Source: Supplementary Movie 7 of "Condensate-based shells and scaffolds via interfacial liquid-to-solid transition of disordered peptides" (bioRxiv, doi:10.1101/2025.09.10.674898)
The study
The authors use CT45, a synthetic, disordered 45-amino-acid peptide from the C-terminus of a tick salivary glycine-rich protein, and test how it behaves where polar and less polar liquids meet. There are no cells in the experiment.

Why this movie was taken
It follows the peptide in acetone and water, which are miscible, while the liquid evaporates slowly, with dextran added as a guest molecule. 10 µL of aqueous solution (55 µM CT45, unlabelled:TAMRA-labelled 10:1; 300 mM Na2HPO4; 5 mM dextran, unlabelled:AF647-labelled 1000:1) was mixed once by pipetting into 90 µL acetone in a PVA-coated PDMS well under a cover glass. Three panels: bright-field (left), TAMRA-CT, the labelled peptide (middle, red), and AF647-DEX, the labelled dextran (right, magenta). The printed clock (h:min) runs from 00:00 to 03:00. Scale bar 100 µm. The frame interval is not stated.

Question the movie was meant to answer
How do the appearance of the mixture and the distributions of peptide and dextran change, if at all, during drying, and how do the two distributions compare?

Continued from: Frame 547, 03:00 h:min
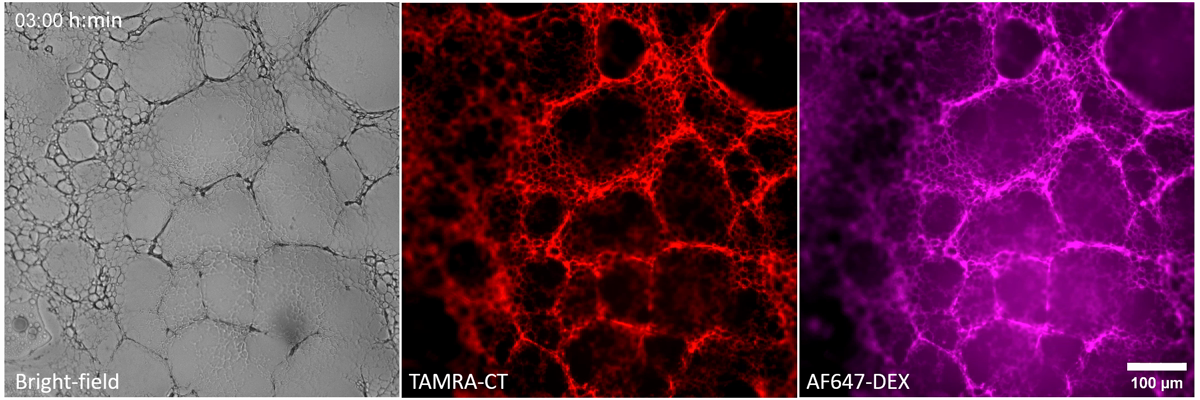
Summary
CT45, phosphate and dextran in acetone–water form an emulsion, probably because salt and dextran draw water into a separate phase. Evaporation then shifts the solvent balance and crowds the solutes. From 00:00 to about 01:16 the large droplets kept their neighbours without visible fusion, but after 00:28 they swelled slowly, by about 5% in diameter. Dextran rimmed several of them from the start, and CT45 did so much more faintly from about 00:14. From 01:18 solute-poor compartments opened, swelled and merged. By 01:42 CT45 and dextran shared a bright, continuous network around large compartments and small, partly polygonal droplets. The labelled phase is probably water-rich and the dark droplets acetone-rich, although gas may later have replaced their liquid. Flow stopped near 01:50, probably because the network gelled or dried. The walls then held their places to 03:00, and better focus at 02:24 showed honeycombs of small cells between large compartments. Condensates of the parent tick protein can also turn from liquid to gel over hours (PMC11794139). Without peptide-free or dextran-free controls, neither the emulsion's stability nor the scaffold can be credited to CT45.

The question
The movie answers this partly. The appearance changes clearly: a crowded emulsion (00:00, 00:28) becomes a foam-like network (01:42) and then a fixed scaffold (02:24, 03:00). CT45 and dextran both go from diffuse to concentrated between compartments and then in their walls, so their distributions broadly match. They differ in three ways: dextran shows clearer early rims (00:28), a later haze inside compartments where CT45 is sparse (02:24, 03:00), and weaker walls toward the left margin, where CT45 walls persist (02:24). True separation is not established, because out-of-focus light, near-saturated signal at 01:42 and changing dye emission limit the comparison. The movie also cannot show whether CT45 holds the dextran or both simply prefer the same phase.

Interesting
First, over an hour without fusion ended within minutes (01:18–01:42), after a slow swelling that began between 00:28 and 00:52. The emulsion may have crossed a solvent threshold and inverted, or scattering may have hidden the same arrangement earlier. I am sure of the timing and unsure of inversion. Confocal stacks with a dye for the acetone-rich phase, at known solvent compositions, would tell.

Second, small honeycomb cells survived beside merged compartments. Gelling walls may have trapped a half-coarsened foam. The arrest is clear; gelation is only probable. In the paper's Supplementary Movie 6, where acetone left fast, CT45 ringed droplets brightly but the rings broke within about four minutes, so drying rate may matter. Photobleaching recovery across 01:50, rewetting, and drying with CT45 omitted or replaced by a scrambled peptide would test wall fluidity and the peptide's role.

Third, as dextran's haze rose inside compartments between 01:50 and 02:06, its excess in the walls fell by about a quarter while CT45's hardly changed. Some dextran may have spread from the walls before they fully set. The smaller later rise left the wall excess steady and is explained more simply by dye emission, stray light or background; my confidence in real separation is low to moderate. Swapped dyes, free-dye controls and depth sections would separate these.

